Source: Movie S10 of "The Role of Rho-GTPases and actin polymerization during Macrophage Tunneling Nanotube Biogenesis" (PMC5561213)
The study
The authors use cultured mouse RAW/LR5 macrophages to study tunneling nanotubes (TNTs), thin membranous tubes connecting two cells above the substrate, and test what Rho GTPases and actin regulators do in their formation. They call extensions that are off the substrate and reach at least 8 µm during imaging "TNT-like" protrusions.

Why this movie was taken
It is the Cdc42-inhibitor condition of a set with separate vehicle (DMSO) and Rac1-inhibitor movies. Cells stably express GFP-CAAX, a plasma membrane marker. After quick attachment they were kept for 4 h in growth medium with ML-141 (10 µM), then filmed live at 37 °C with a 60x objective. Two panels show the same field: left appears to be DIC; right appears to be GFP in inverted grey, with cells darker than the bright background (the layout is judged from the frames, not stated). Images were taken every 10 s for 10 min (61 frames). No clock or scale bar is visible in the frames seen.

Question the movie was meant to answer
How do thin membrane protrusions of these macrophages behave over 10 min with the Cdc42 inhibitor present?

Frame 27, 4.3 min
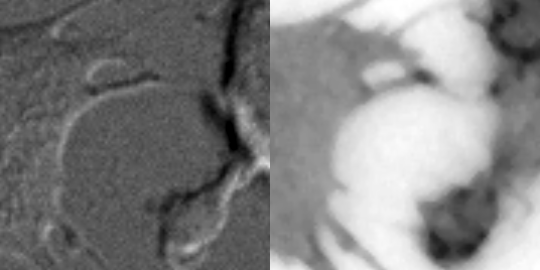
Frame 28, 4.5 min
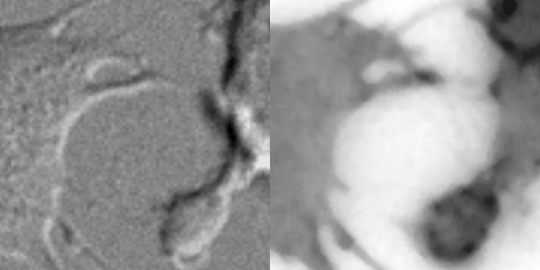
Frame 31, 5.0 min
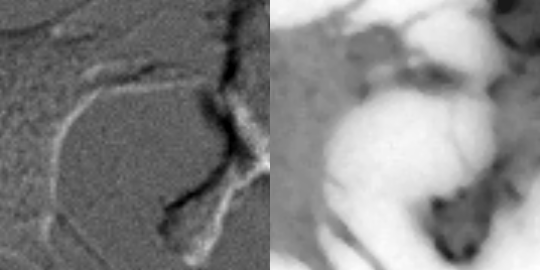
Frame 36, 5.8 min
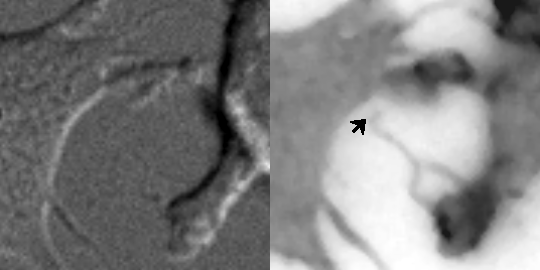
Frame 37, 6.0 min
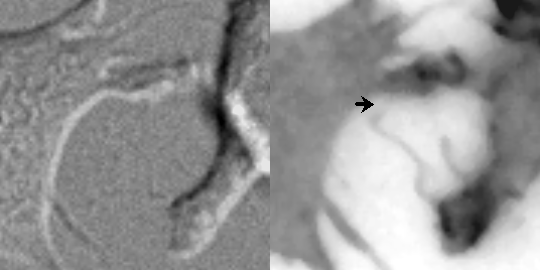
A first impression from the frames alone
The fork at the base of the long process may be two separate protrusions that met, not a hole in one veil. Seen: a fine GFP-CAAX line rises from the thicker cell's flank at 4.2 min and again at 5.0 min. The side arm of the fork at 5.7-5.8 min and the free hook at 6.0 min start from nearly the same part of the flank, and the hook lies close to where the earlier lines lay. By 6.2 min the hook is gone while the long process stays. The notes read the fork as a thinning veil with an opening. Inference: a raised strand on the flank may have swept sideways, touched the arm growing from the lobe, stuck to it for about 10-20 s, then peeled off and sprung back. Two protrusions of one cell would then have made a short-lived Y junction by lateral contact. A faint veil at 5.2-5.3 min still favours the hole model, so both remain open.

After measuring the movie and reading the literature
Two protrusions may touch, making a false branch
In one drug-treated macrophage, a long thin protrusion looks forked in two consecutive images, probably because a second, shorter protrusion from the same cell touched it and let go, although the touch itself was not seen and a brief membrane sheet, an overlap in depth or a true branch cannot be ruled out.

The decisive step was not seen. If a strand swept from the flank to the long process, it should be visible on the flank just before the fork, and in 3 of 3 frames before it (5.2-5.5 min) none is detected. Depth and actin, which would show touch or separate bundles, were not recorded. What follows rests on one fork, in one cell, in two frames.

A macrophage treated with the Cdc42 inhibitor sends a long thin process across a gap. At 5.7 and 5.8 min its base is forked: one arm comes from the lobe, the other from the flank of the thicker cell body.

The seen parts hold up. A line stands on the flank at 4.2 and 5.0 min, clearly above background (depths 27 and 15; line-free maximum 8.9). The free hook is present at 6.0 min and gone at 6.2 min. Side arm and hook match in length (43 and 42 px) and nearly in root, and the hook points as the earlier lines did, though those were longer (72 and 63 px). The long process has its own earlier history as a spike from the lobe.

One part of the note is wrong. No veil is measurable at 5.2-5.3 min. A diffuse patch is present at 5.5 min, and ten seconds later the loop is clear. The patch fits a short-lived sheet, or a strand passing out of focus.

Contact of two protrusions is still the best reading (about 0.55, inference): a flank strand existed earlier, the hook is rooted on the flank, and the side arm stops at the long process in both fork frames. A brief sheet (0.25), overlap in depth (0.1) and a true branch (0.1) remain. Pulling and recoil are not supported, because the kink in the long process does not relax when the arm leaves.

In 1 of 4 other movies (Rac1 inhibitor) two protrusions of one cell also come together within 10-20 s, judged by eye. A fork that releases a hook was found in 0 of 4. Nothing here tests a role of the drug.

The paper's Fig. 4a shows this field, omits the two fork frames and shows the hook unmarked at 370 s. The text says precursors can be branched and can intertwine and fuse. The nearest opened paper describes sideways-moving filopodia of one cell that merge; what is left as new is the letting go, in free macrophage protrusions, seen once. This is a plausible new case of a known kind, and modest.

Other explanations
1. A veil opens a hole and its edge then breaks (about 0.25). For: diffuse GFP in frame 34 just where the side arm forms; no flank strand in frames 32-34; a broken edge would also leave a hook. Against: no veil in frames 32-33, loop clear 10 s after the patch, and a flank strand a minute earlier.

2. Overlap in projection with no touch (about 0.1). For: single plane, strong haze, 10 s steps, no kink relaxation on release. Against: in 2 of 2 frames the side arm stops at the long process, and the junction moves with both.

3. A true branch that broke or retracted (about 0.1). For: the paper says such protrusions can be branched. Against: the long process is seen before the fork, and the hook is rooted on the flank. Line darkness (distal/lower/side 164/190/140 and 207/182/199) does not settle it.

4. Noise or display artefact: rejected for the lines, fork and hook (depths 15-28).

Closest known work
Nearest opened: PMC2910478 (passages), lateral filopodia of B16F1 melanoma cells that move sideways and sometimes merge. Same: two protrusions of one cell meet. Differs: inside an adherent lamellipodium, and the merger becomes actin arcs. Left as new: letting go again, in free off-substrate macrophage protrusions, seen once.

PMC5561213 (source; opened): branched precursors, and precursors that intertwine and fuse. Differs: lasting joins.

PMC7296148 (opened, passages): drifting actin bundles in fibroblasts collide and merge like a zipper from their tips. Differs: within the lamellipodium, with fusion.

PMC8355319 (opened, passages): macrophage ruffles mostly meet by collision; veils between actin tentpoles reported in RAW 264.7 cells, which supports the veil rival. Differs: macropinosome closure.

PMC5478281 (search opening only): reversible zippering of axon shafts. Differs: axons.

The searches (7) found no same-cell reversible fork in macrophages, but were limited to titles and abstracts.

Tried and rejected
Tension and recoil: the kink does not relax on release, so 'sprung back' is not supported. Continuous flank strand: not found in frames 32-34. Additivity of membrane signal: inconclusive in the haze gradient. Veil by box intensities: none in frames 32-33, diffuse patch in frame 34. DIC as an independent view: strands and fork not clearly seen, so no test. The ridge scan also misses the long process in frame 34, where it looks blurred, so absence in a frame is weak evidence in either direction.

